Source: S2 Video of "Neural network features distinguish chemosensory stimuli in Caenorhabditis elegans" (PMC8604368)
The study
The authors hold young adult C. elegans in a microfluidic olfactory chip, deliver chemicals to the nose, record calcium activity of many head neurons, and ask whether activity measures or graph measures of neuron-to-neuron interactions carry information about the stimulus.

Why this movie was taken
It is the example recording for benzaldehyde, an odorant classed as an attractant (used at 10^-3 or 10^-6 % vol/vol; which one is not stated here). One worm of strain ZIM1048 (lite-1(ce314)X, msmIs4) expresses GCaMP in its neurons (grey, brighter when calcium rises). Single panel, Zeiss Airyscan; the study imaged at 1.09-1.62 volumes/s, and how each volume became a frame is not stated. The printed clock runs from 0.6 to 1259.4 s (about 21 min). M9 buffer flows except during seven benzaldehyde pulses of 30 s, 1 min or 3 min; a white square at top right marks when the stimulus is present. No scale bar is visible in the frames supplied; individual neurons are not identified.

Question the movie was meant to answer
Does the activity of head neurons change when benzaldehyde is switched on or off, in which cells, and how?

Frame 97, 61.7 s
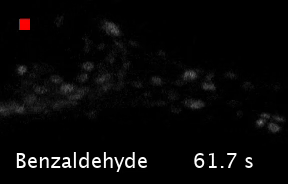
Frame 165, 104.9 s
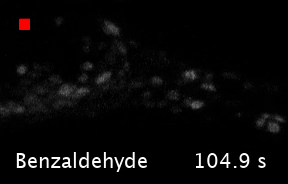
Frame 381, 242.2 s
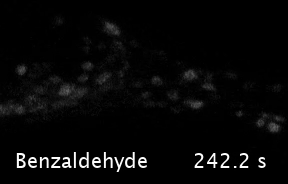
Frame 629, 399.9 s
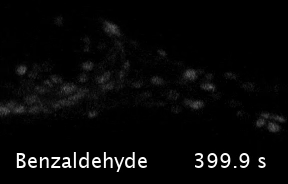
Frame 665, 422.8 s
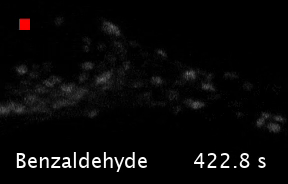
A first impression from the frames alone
The ON and OFF peaks at one site are offset in position, suggesting two overlapping cells of opposite polarity. Seen: this site leads at each onset (within about 5 s) and peaks again within about 8 s of all seven removals. The notes report a small centre shift between the ON and OFF signals in the same direction every time. Inference: an ON cell and an OFF cell overlap in the displayed view. An automated segmentation would merge them into one biphasic neuron, which would distort any graph measure of neuron-to-neuron interaction. One neuron with two phases, such as an interneuron receiving both ON and OFF input, remains possible.

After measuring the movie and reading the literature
One spot's odour-on and odour-off flashes are offset
In one worm, a bright spot that flashes at all seven arrivals and all seven removals of benzaldehyde flashes in a slightly different place each way, so it probably holds at least two cells, although both ends respond both times and a simple on-cell plus off-cell pair is not shown.

In one worm, an elongated bright site at the edge of the crowded head ganglion brightens at 7 of 7 benzaldehyde onsets and 7 of 7 removals. The flashes are not in the same place. The removal flash is centred 1.0-2.2 px left of and 0.7-1.5 px below the onset flash in all seven pulses, and every removal centre lies left of and below every onset centre (49 of 49 pairs). The tissue is still: eight neighbours shift by 0.10 px or less on average, while the site shifts 0.67 px even without subtraction. Of 3,432 ways to label the 14 maps, only the true split and its mirror image separate them this well.

The first reader inferred one ON cell over one OFF cell. The decisive tests, z stacks and cell labels, cannot be run, and three measurements go against that simple version. Both ends rise at both switches, 7 of 7 each, above all 107 null windows. Demixing by NMF or two Gaussians does not yield a pure ON and a pure OFF source, and the two-Gaussian gain is no larger than for a control cell. The ends fluctuate together during odour (r 0.58, controls 0.18 or less).

What does survive is the weaker claim of more than one body. Subtracting the scaled maps leaves two cell-sized spots, about 7 px apart, repeatable between odd and even pulses. The onset response weakens with repetition while the removal response stays steady. Opposite-polarity neighbours are expected: benzaldehyde excites AWA on addition and AWC, ASE and AWB on removal (PMC4577979), and an OFF cell lies directly below. In the other four movies no site is biphasic, but ON-only and OFF-only sites lie 6-12 px apart in 4 of 4, so overlap in one worm is plausible. I put at least two bodies at 75-80%, strictly ON-only and OFF-only cells at about 45%, two biphasic bodies at 30%, one elongated biphasic neuron at 20%. Identity and mechanism are unseen.

The paper passages read do not discuss the site. Its traces for this worm are in S7 Fig, but five attempts displayed only the 2-nonanone panel. Whether CaImAn merged these signals, and whether that changed any graph measure, is untested. Mixed signals from overlapping cells are a known problem (abstracts only). This is a real, modest caution about one site.

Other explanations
1) Two biphasic bodies, for instance a left/right pair, with unequal ON:OFF ratios: about 30%. For: two difference spots, both ends respond both ways. Against: an ON source covering both ends plus an OFF source gives the same picture; no other site in five movies is biphasic.
2) One elongated neuron, two phases weighted to different parts: about 20%. For: ON and OFF maps correlate 0.91 (within-phase 0.95-0.96), ends covary, demixing fails. Against: cell-sized difference spots, long ON footprint (sigma about 7 px).
3) Movement or focus at the switch: under 5%. Lateral movement excluded to about 0.1 px. Focus is only indirectly tested: six quiet neighbours change by at most 2.1 grey levels on 27-49, against 14-62 at the site; two of them, (21,69) at OFF -2.10 and (208,87) at ON +1.63, exceed two null standard errors.
4) Bleed from the OFF cell below: it would pull OFF right, but OFF is left; may add to the downward part.
5) Loss of tonic ON at removal biasing the OFF map: not sole cause; pulse 1 had decayed to baseline yet shifts -0.98,+1.39, and maps against pre-pulse baseline still shift (102.45,78.31 vs 103.73,77.47).

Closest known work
Nearest, opened in passages: PMC4577979: labelled single-neuron imaging of benzaldehyde, AWA ON and AWC/ASE/AWB OFF. Same: opposite-polarity benzaldehyde cells. Differs: labelled cells, no overlap question. Left as new: only that, in one worm of this dataset, one site shows both phases with a fixed sub-cell offset.
PMC13690342 (opened): legend listing AWC ON and OFF responses to 1-octanol; same: both phases in one class; differs: odour. 
PMC13661047 (opened): whole-brain ON and OFF clusters; differs: bacterial stimulus, no overlap found in passages. 
Not opened, abstracts only: PMC5871355, PMC10515957 on demixing overlapping cells; PMC4894571, PMC10959381 on densely packed worm nuclei.

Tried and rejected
Rejected as causes: lateral motion, saturation, bleed from lower neighbour, tonic ON subtraction. Failed to support the two-cell reading: NMF ranks 1-3 (explained 0.67, 0.78, 0.81; one rank-2 component was mainly the lower neighbour), free two-Gaussian fit, end-to-end covariation. Added after review: within-phase control, null windows, map subtraction, focus proxy. Untested: whether CaImAn merged the cells and whether graph measures changed (raw stacks and the S7 benzaldehyde panel unavailable); lag between the ends (frames 2.54 s apart).

